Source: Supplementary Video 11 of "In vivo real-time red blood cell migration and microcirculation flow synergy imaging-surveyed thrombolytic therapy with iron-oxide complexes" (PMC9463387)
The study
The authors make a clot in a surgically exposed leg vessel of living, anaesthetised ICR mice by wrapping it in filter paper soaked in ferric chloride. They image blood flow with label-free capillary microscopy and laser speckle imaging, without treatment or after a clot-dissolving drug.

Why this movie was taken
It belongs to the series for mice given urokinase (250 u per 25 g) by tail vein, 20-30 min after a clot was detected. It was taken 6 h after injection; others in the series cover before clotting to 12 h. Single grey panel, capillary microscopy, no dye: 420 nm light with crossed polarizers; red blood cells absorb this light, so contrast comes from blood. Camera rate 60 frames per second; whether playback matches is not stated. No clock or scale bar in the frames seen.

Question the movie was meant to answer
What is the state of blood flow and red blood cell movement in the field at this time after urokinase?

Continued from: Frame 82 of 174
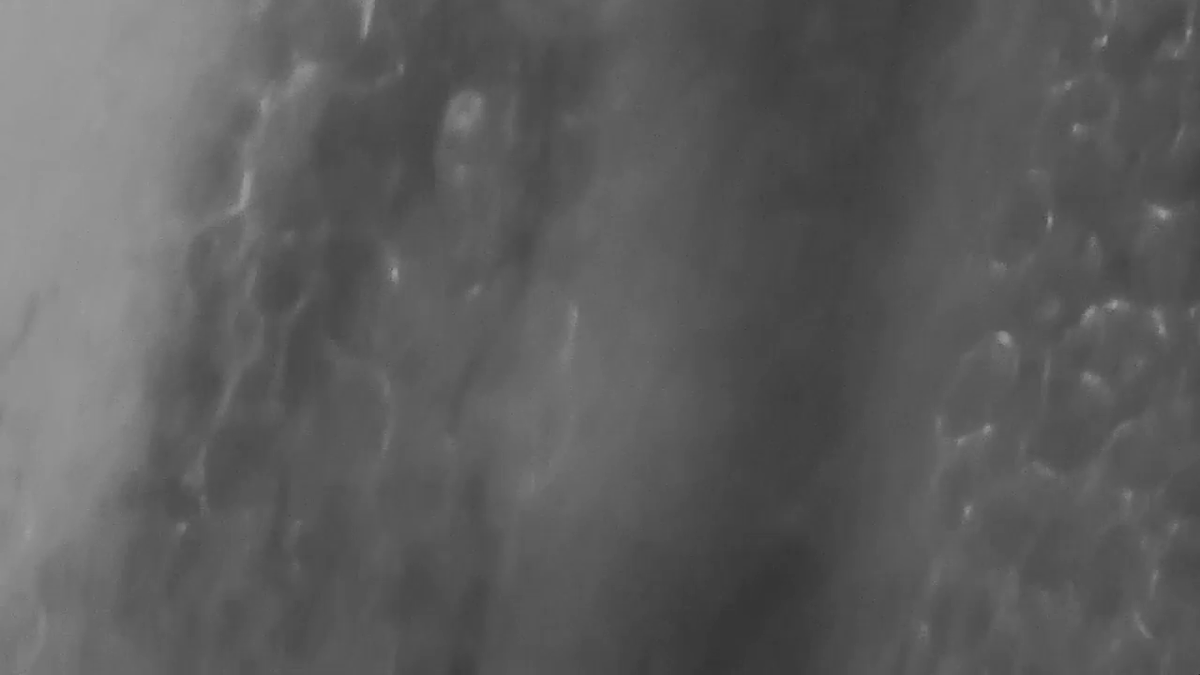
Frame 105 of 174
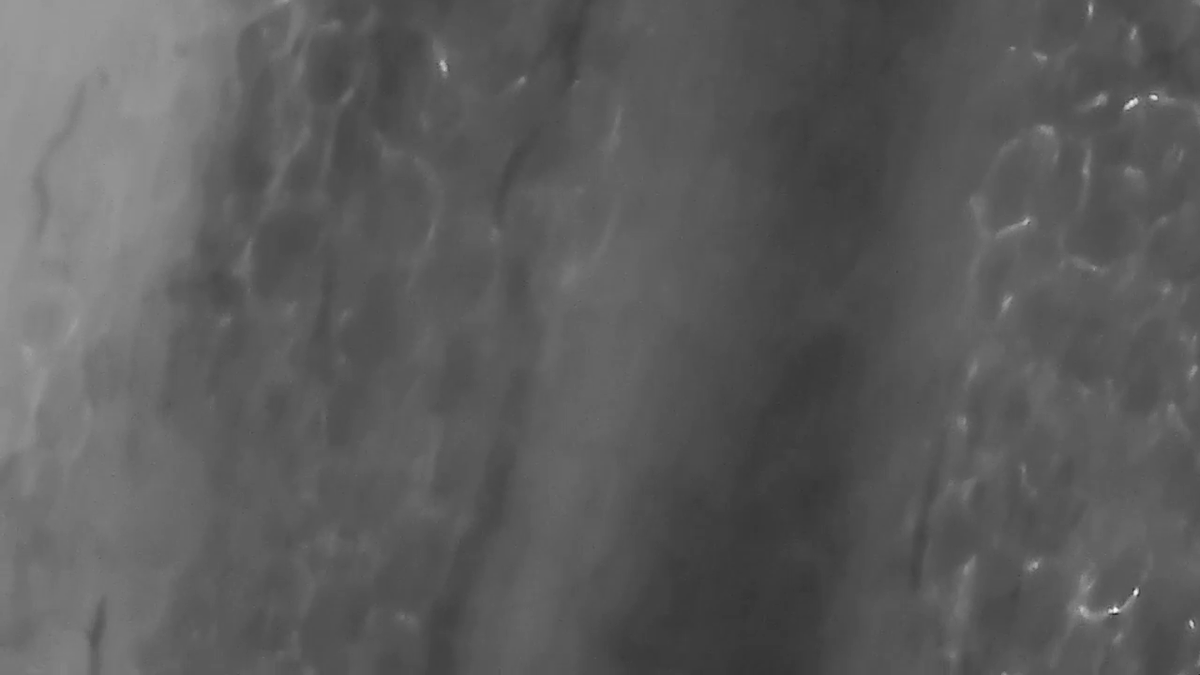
The leg tissue is carried along the vessel in two advances: the first fades to a near-stop around frame 89, and a second builds from about frame 93 and eases by frame 98. It ends more than two fat-cell widths along, without visible reversal. The stillest stretches (frames 90-92 and 101-104) are repeated images, so the time between advances cannot be matched to a heartbeat or a breath. The flanks keep nearly constant spacing, so nothing here marks a pulse in this vessel; continued movement of the leg or preparation explains the slide as well.

The thin line in the pale tissue is revealed as a winding, dark thread, with similar segments nearby and beside the band. These are probably small blood-filled vessels, making a crease less likely, though no red cells or plasma gaps can be followed inside them.

Within the main band, a darker patch travels with the fat cells rather than slipping past them. It probably reflects wall, depth or stationary blood, but flow could pass unseen beneath, leaving reperfusion undecided.

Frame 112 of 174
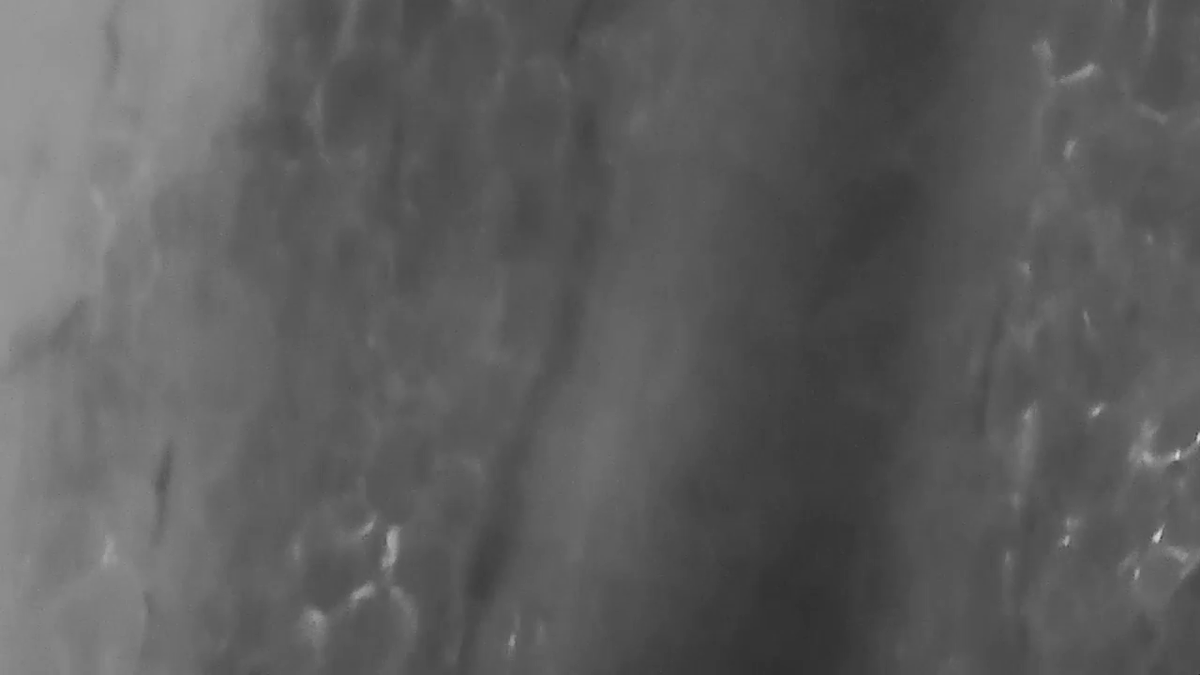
The leg tissue continues along the vessel in short bursts: it shifts, slows, advances again, nearly stops at frames 109-110, then lurches obliquely. Both flanks travel almost equally, so the vessel is again carried with its bed, without measurable distension. At 60 frames per second these bursts fall only about 0.05 s apart, too close for one beat each in a typical anaesthetised mouse. A twitch, handling, movement of the preparation or uneven playback is more plausible.

The band's darker patch keeps its place beside the fat, so it is probably wall, depth shading or stationary blood rather than a passing column of red cells. A dark thread along the band's flank continues over several fat-cell lengths, suggesting a small companion vessel, though a connective-tissue cleft could look similar. No red cells can be followed in either, and the near-stop lasts only a single step, so reperfusion remains undecided.

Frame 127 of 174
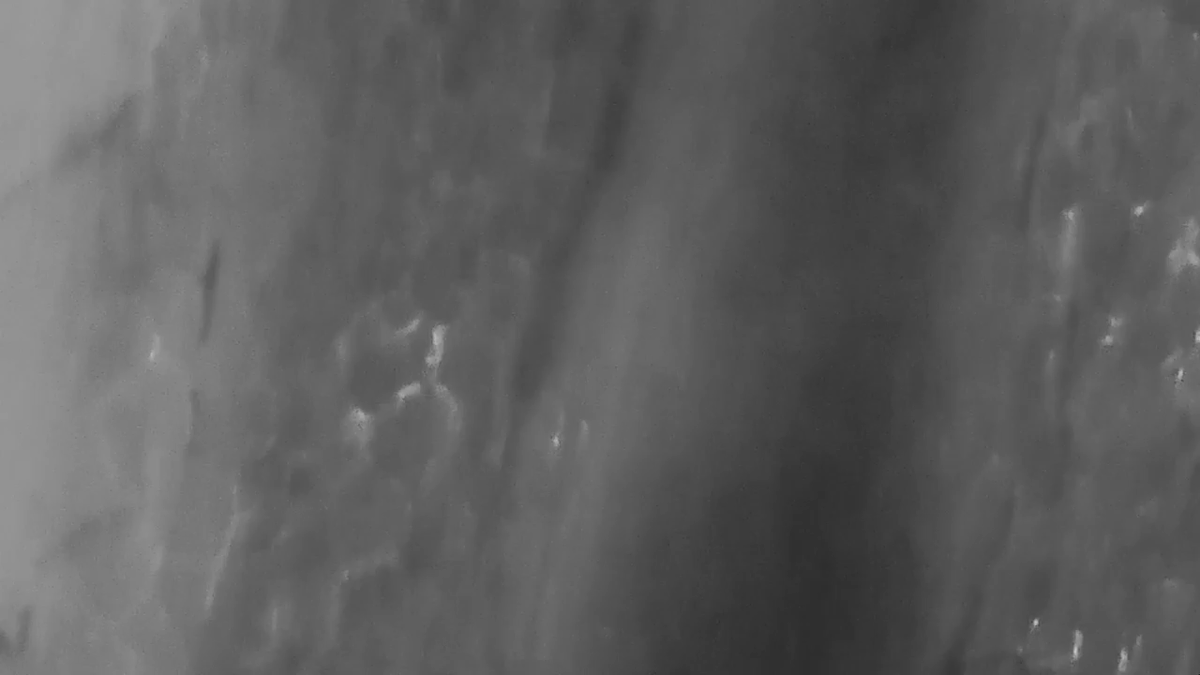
The leg tissue is still being carried along the vessel with a slight sideways drift, between two and three fat-cell widths in all. It slows gradually to frame 117, restarts gently from frame 119, then moves faster but unevenly to the end. The complete stop at frames 117-119 is a repeated image, so only the slowing around it is real and its timing cannot be compared with a heartbeat. Landmarks on both flanks travel nearly equally, so the vessel again rides with its bed without measurable distension.

The small dark thread in the pale tissue offers a sharper test than the deep main band. It keeps its tapered ends, length and side spur while moving with its surroundings. Its ends probably mark where a small vessel dips out of focus, or a stalled red-cell column; a crease is still possible. A continuous column could flow unseen, so a fixed outline does not prove stasis.

The main band still shows no traceable red cells, so its reperfusion remains undecided.

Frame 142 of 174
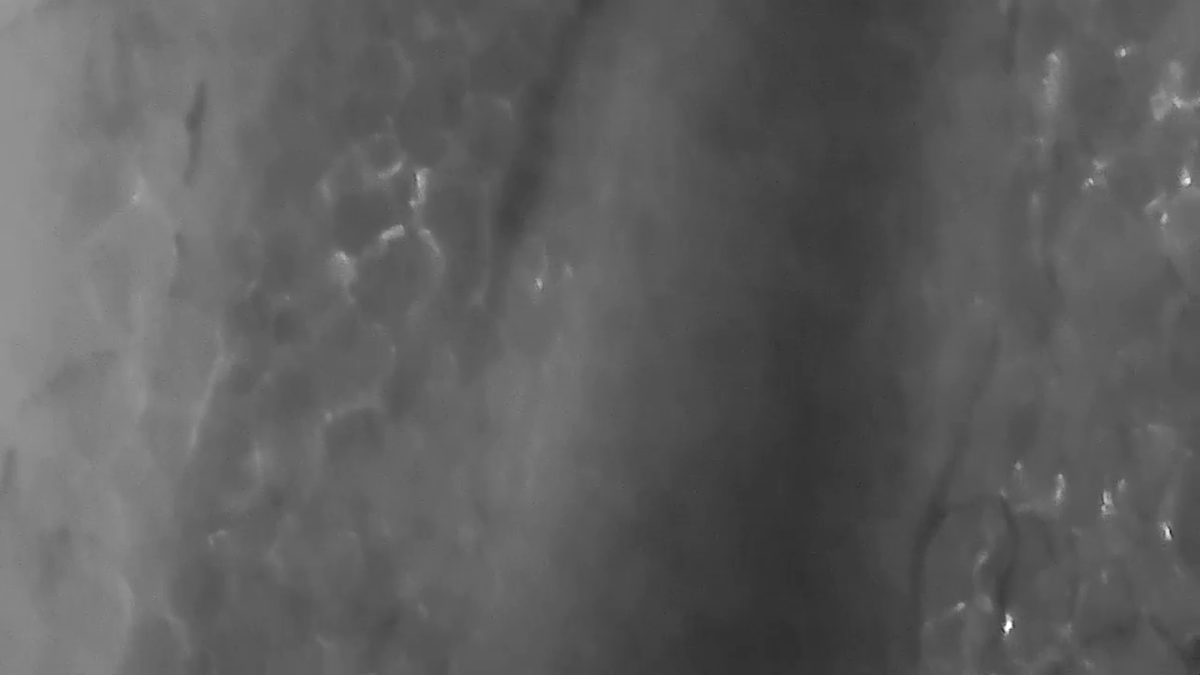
The leg tissue keeps sliding along the vessel, by about two fat-cell widths. It slows to small steps around frames 131-136, then advances again as its slight sideways drift reverses. The full stop at frames 132-134 is a repeated image, so this slowing gives no usable interval for a heartbeat or breath. Landmarks on both flanks travel nearly equally, so no distension is measurable, and continued movement of the leg or preparation explains the slide.

A dark, branching thread comes into view beside the main band and arches around presumed fat cells. Fat is normally threaded with capillaries and small venules, so this is probably a blood-filled microvessel, though a connective-tissue cleft remains possible. Its shape holds once exposed, and no red cells or plasma gaps can be followed along it.

Fat-cell borders are sharper now, yet the main band stays blurred and without traceable red cells. Better surface focus still does not reach its blood, so reperfusion remains undecided.

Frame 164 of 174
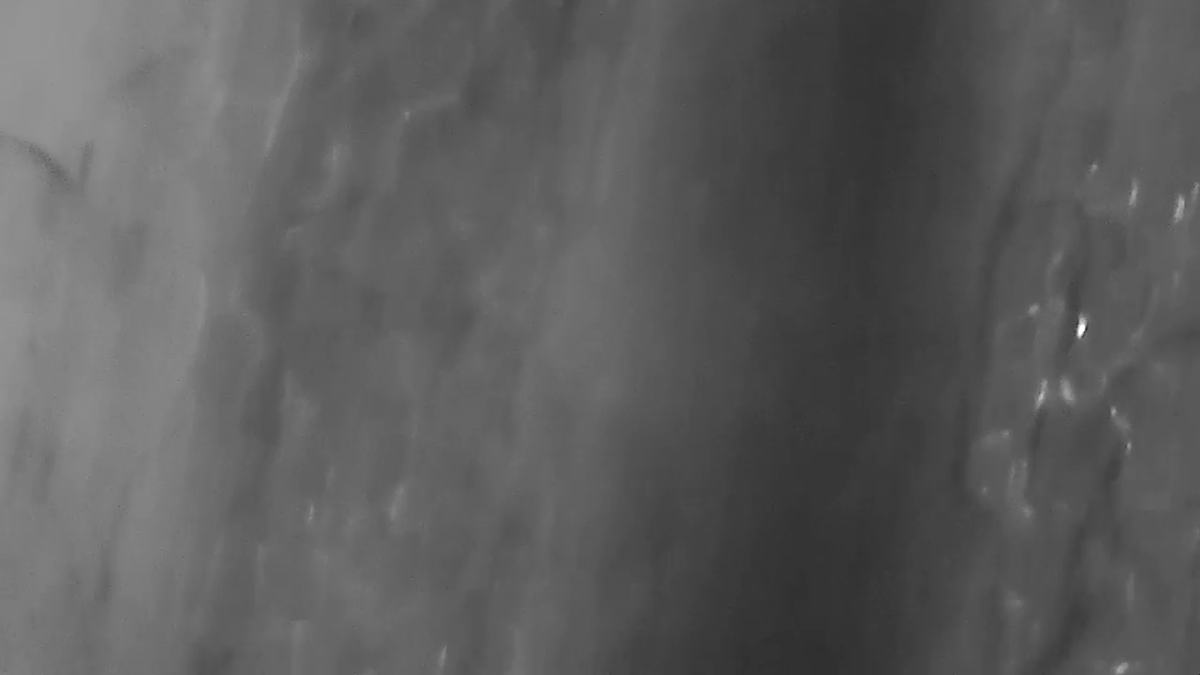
The leg tissue creeps for about fifteen frames, its sideways drift reversing, then surges along the vessel from around frame 157. Most of its advance, nearly four fat-cell widths, comes in those last few frames. Landmarks on both flanks cover nearly the same distance, so the vessel again rides with its bed without measurable distension. Part of the creep (frames 152-155) is a repeated image, so its duration cannot be set against a heartbeat; the steady creep and one-way surge suit movement of the leg or preparation.

The creep and surge expose more of the dark threads among the presumed fat cells: the arching one divides beside the band, and another curves between neighbouring cells. Such a branching course strengthens the microvessel reading, though clefts could follow the same borders. A curved thread meets a straight one in the pale tissue, perhaps a vessel branch or a crossing fibre.

During the slow creep the arching thread keeps its darkness along its whole length, with no pale gap seen travelling through it. Only a nearly complete plasma gap would stand out here, so steadily packed cells could flow or stand still with the same look. No red cells can be followed in the main band either, leaving reperfusion undecided.

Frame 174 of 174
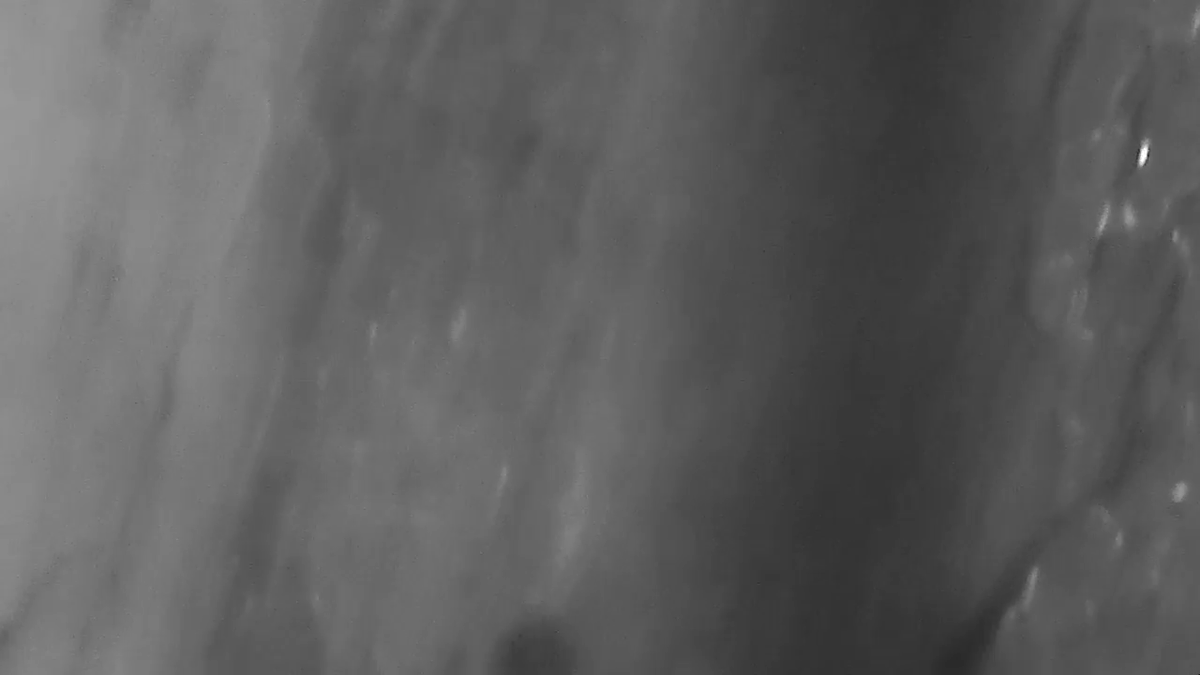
The leg tissue keeps sliding along the vessel, about two fat-cell widths further: its surge eases around frames 166-168, an image repeats to frame 172, then the tissue moves fast again to the end. Landmarks on both flanks travel almost equally and their spacing across the band is unchanged, so the vessel still rides with its bed without measurable distension.

The slide exposes more of the dark thread among the presumed fat cells. It runs obliquely toward the main band and widens and darkens as it nears the band's edge, as a small tributary or side branch would, though a shaded cleft between fat lobules could look similar. A blurred, rounded dark body also enters on the band's other flank in the last two frames. Its smooth outline would suit the bend of a blood-filled vessel, perhaps one crossing the band and continuing as this thread; trapped blood, clot or something lying on the tissue remain possible. The stretch that would join them is not seen.

No red cells can be followed in the band or threads. This movie therefore ends without showing whether urokinase restored flow at six hours: blood is probably present, but neither reperfusion nor stasis is demonstrated.

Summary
In this exposed mouse leg, a broad dark band, probably a blood-filled vessel, runs through presumed perivascular fat. Haemoglobin absorbs the 420 nm light, so blood darkens the vessel whether flowing or stalled. Ferric chloride injures the vessel and triggers clotting; urokinase generates plasmin to cut the fibrin.

The 174 frames last about 2.9 s if playback is 60 frames per second, but 28 steps are repeats of the previous image, in eleven short freezes, so heart or breathing rhythms cannot be read from the stops. The vessel and fat move together throughout, and the band keeps its width to about two per cent during the slow stretch of frames 50-71. They slide one way along the vessel until about frame 20 (0.3 s), reverse by frame 25 (0.4 s), then travel the other way in irregular bursts, over twenty fat-cell widths in all, surging from about frame 157 (2.6 s). The series' pre-clot, 2 h and 12 h movies also slide across the tissue, so this long travel is probably movement of the stage or preparation, perhaps with breaths or twitches added. Rounded fat-cell borders are clear by frame 71 (1.2 s). Later, fine dark threads appear, one widening toward the band by frame 174 (2.9 s).

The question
The movie does not answer how blood and red cells were moving six hours after urokinase. Blood is probably present in the main band, and no sharp-edged plug is evident within it, but neither observation shows reperfusion. The stops at frames 90-92, 117-119 and 132-134 are repeated images and cannot test flow. In genuinely slow stretches (frames 43-46, 50-71 and 142-151) no red cells or plasma gaps can be followed, and the band's faint shading moves with the fat. That is not proof of stasis: no moving cells could be traced in the band of the pre-clot movie either. The band stays blurred beside sharper fat-cell borders, so its blood probably lies below focus; fast flow, stasis and residual clot could all look like this. The motion in frames 157-174 is whole-tissue movement, not red-cell migration. Laser speckle of the same field could help decide, after correcting for tissue motion.

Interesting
1. Dark threads branch and arch around the presumed fat cells, and one widens toward the main band (frames 149-174). It could be a tributary that would drain the fat or bypass a clot. I am fairly confident that the branching threads are small vessels, but not that one joins the band. A fluorescent plasma tracer with depth imaging would separate vessel from cleft and show any flow.

2. A rounded dark body enters beside the band at the end (frames 173-174). In the 2 h movie of this series, a similar rounded shape is the bend of a dark vessel that crosses the band and continues as a thin straight one. A vessel bend is therefore the likeliest reading here, with moderate confidence; whether it is the same vessel is unknown, and trapped clot or surface material is not excluded. Moving the field a little further, then labelling fibrin and platelets, would tell.

3. Presumed fat cells flank the vessel closely (frame 71). Their identity is fairly likely; any effect on treatment is a guess. In other work, fat is one source of PAI-1, which inhibits urokinase (PMC9454110), so it might locally limit clot lysis. A lipid stain would test identity; comparing lysis after local PAI-1 inhibition would test function.

